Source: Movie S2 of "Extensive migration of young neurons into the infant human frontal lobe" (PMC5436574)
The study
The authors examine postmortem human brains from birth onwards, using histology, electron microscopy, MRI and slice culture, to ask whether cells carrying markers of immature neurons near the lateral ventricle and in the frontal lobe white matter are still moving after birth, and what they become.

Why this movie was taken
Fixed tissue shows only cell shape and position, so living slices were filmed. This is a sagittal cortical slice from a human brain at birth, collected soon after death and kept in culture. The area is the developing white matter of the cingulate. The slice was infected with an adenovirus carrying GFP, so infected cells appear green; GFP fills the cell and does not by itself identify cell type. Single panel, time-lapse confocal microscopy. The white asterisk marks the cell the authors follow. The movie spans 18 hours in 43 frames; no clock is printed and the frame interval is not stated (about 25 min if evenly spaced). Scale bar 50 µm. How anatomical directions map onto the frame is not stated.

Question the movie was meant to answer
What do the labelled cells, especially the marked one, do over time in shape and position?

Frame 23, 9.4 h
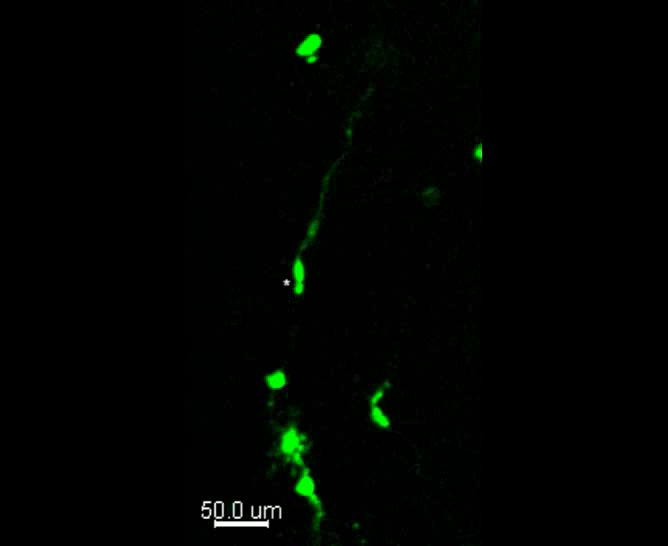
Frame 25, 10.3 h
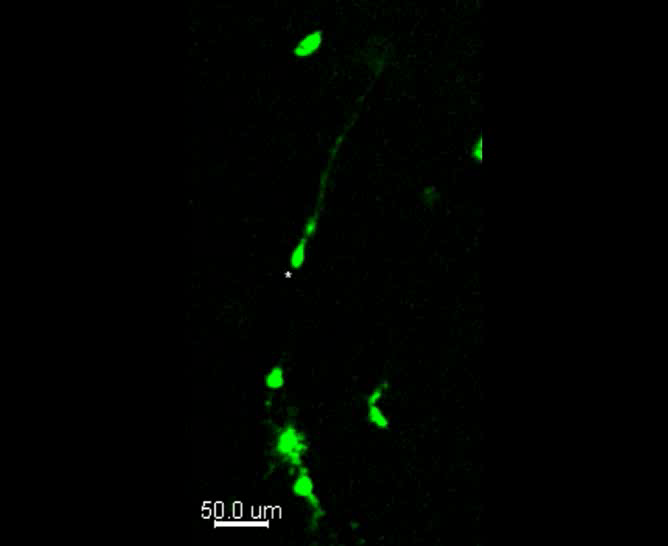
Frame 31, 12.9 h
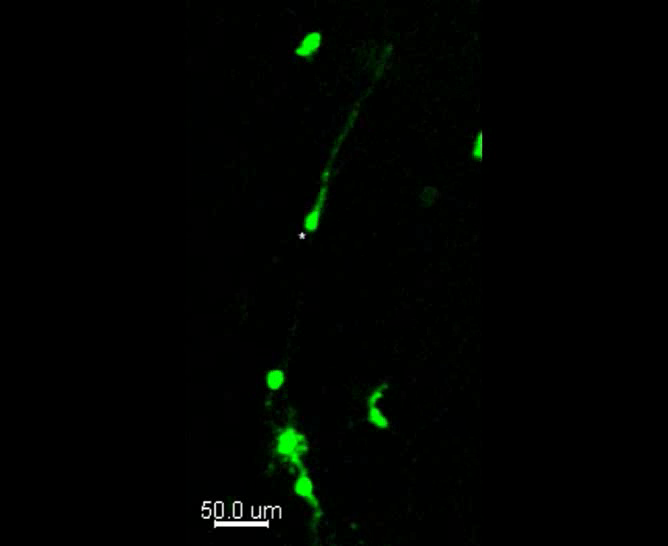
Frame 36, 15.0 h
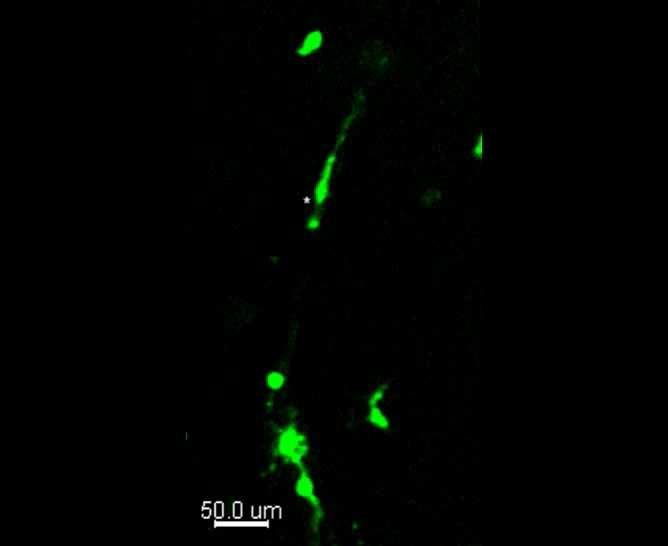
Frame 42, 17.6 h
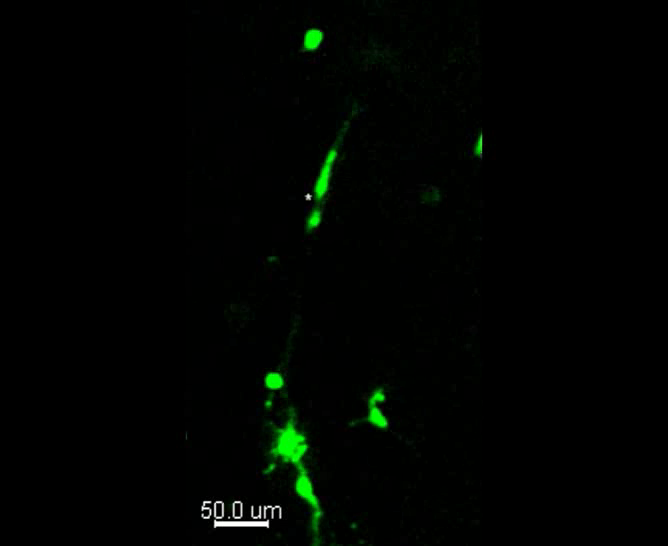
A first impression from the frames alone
The leading tip enters a pre-existing dim patch, then the far process fades and the soma's advance stalls. Seen: a diffuse patch, probably an out-of-focus labelled cell, is present from the first frames. The tip reaches it at about 10.3-12.9 h. The far shaft then dims and breaks up between 13.3 and 14.6 h, and the third step remains unfinished from 13.7 h. The notes describe the loss and stall but not the patch. Inference: contact with a cell or structure there may have triggered withdrawal, pruning or a change of path. Known: growth cones can collapse on contact with repulsive cells. The order could be coincidental, the patch may lie at another depth, and the dim tip may only have left focus.

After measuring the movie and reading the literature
Neuron's tip passes a blur, then is lost
In one migrating neuron in a newborn human brain slice, the long front arm grew across a blurry patch and its far end later vanished, but the cell body moved forward as this happened, so the movie does not show that touching the patch stopped the cell.

A migrating neuron explores with a long leading process and moves its cell body in steps. The first reader suggested that this neuron's tip touched something in a dim patch, then lost its far process and stalled. Two tests that would settle contact cannot be run here: depth of tip and patch, and identity of the patch. What follows concerns one cell.

The ingredients are partly there. The patch is present from start to end. The tip overlaps it from about frame 25, and the shaft just below it disappears between frames 31 and 35, with contrast falling from 22.7 at frame 30 to 1.9 at frame 35.

The sequence differs in two ways. First, the tip did not halt: it ran along the patch and reached about 9 um above its half-height edge in frames 32-34, still near the faint rim. Second, the soma did not stall as the shaft faded. A soma-sized piece moved from y 221 to 186 px between frames 32 and 36, leaving a small rear piece, and the authors' asterisk moved with it. Some of the signal shift is the near shaft filling. Only afterwards was the soma still, for about 3.3 h until the movie ends; earlier pauses away from the patch lasted about 2.5 and 3.3 h.

Some measurements go against an incidental patch. A thin extension re-entered the gap in frames 36-39, stopped short of the patch and was lost again. Both loss episodes found in this cell lie at or just below the patch, and none elsewhere (2 of 2). A local cue therefore stays possible.

Focus is the other concern. The authors used a 10x air objective and repositioned z-stacks every 6-8 h. I find no background step during the fade, but one dim cell brightened and there was sideways jitter up to 1 px.

The other time-lapses do not repeat the link (0 of 2). In movie 4 a leading process is lost with no patch in its path; in movie 3 a branch forms near a diffuse cell while the soma continues.

Fig. 3C shows this cell and pictures the shortening and later soma position without comment in the passages read. Retraction, re-extension and pausing are described in mouse interneurons; verified glial contacts usually leave migration uninterrupted.

My reading (inference, about 0.55) is ordinary leading-process remodelling during a step. Focus change (0.22) and a local cue at the patch (0.15) remain. Cause is untested.

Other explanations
1. Contact or a local cue at the patch triggered withdrawal. For: 2 of 2 loss episodes at or below the patch; regrown tip stops short. Against: tip passed on before loss, delay about 3.7 h, soma advanced, depth unknown, 0 of 2 other movies repeat it. About 0.15.
2. Focus or depth change dimmed the far shaft. For: mid-shaft gap with a farther piece still visible; z-stacks repositioned every 6-8 h; another dim cell brightens (95th percentile 27 to 45, frames 31-35); sideways jitter up to 1.0 px in frames 31-36. Against: background flat at 1.3-1.6, two fixed cells shift under 0.2 px in y, and no step like frames 12-13 (background 1.06 to 2.15) or the 1.8 px jump at frames 22-23. About 0.22 as main cause.
3. Physical break leaving a remnant. For: gap, then isolated spot. Against: a thin link below detection cannot be excluded. About 0.05.
4. Bleaching or display scaling. The right-hand cell's process brightens over frames 31-43 (49.9 to 58.1). Rejected. About 0.03 left for other causes.

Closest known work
Nearest opened: PMC7642122 (by keyword): mouse MGE interneurons repeatedly extend and retract leading process branches, with swellings, nucleokinesis and pauses. Same: the cycle. Differs: mouse explants, frames every 2-10 min.
PMC1950908 (opened by keyword): mouse interneurons contacting labelled glial endfeet: 73% continued, 11% turned back, 8% paused. Same: a neuron meets another labelled structure. Differs: two colours, contact shown in one optical plane.
PMC11412908 (opened by keyword): cites retraction of tangential processes as new ones form.
PMC12321571 (opened by keyword): same slice method in neonatal piglet; no distal-loss analysis in the passages read.
PMC5847171: listing only.
Left as new: one more example, in a newborn human cingulate cell, with a gap and short-lived remnant.

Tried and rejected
Last-pixel tip threshold: locks onto the patch and an early spot; replaced by contrast against flanks. Bright-signal centroid as the only soma measure: confounded by shaft filling, so checked by piece size, width and the authors' asterisk. Whole-patch intensity as a contact readout: the process adds to it. Old-branch loss in movie 3: glow from the neighbour. Bleaching: rejected. Depth test: impossible from a flat movie. My earlier figure of 15 um beyond the patch: corrected to about 9 um.

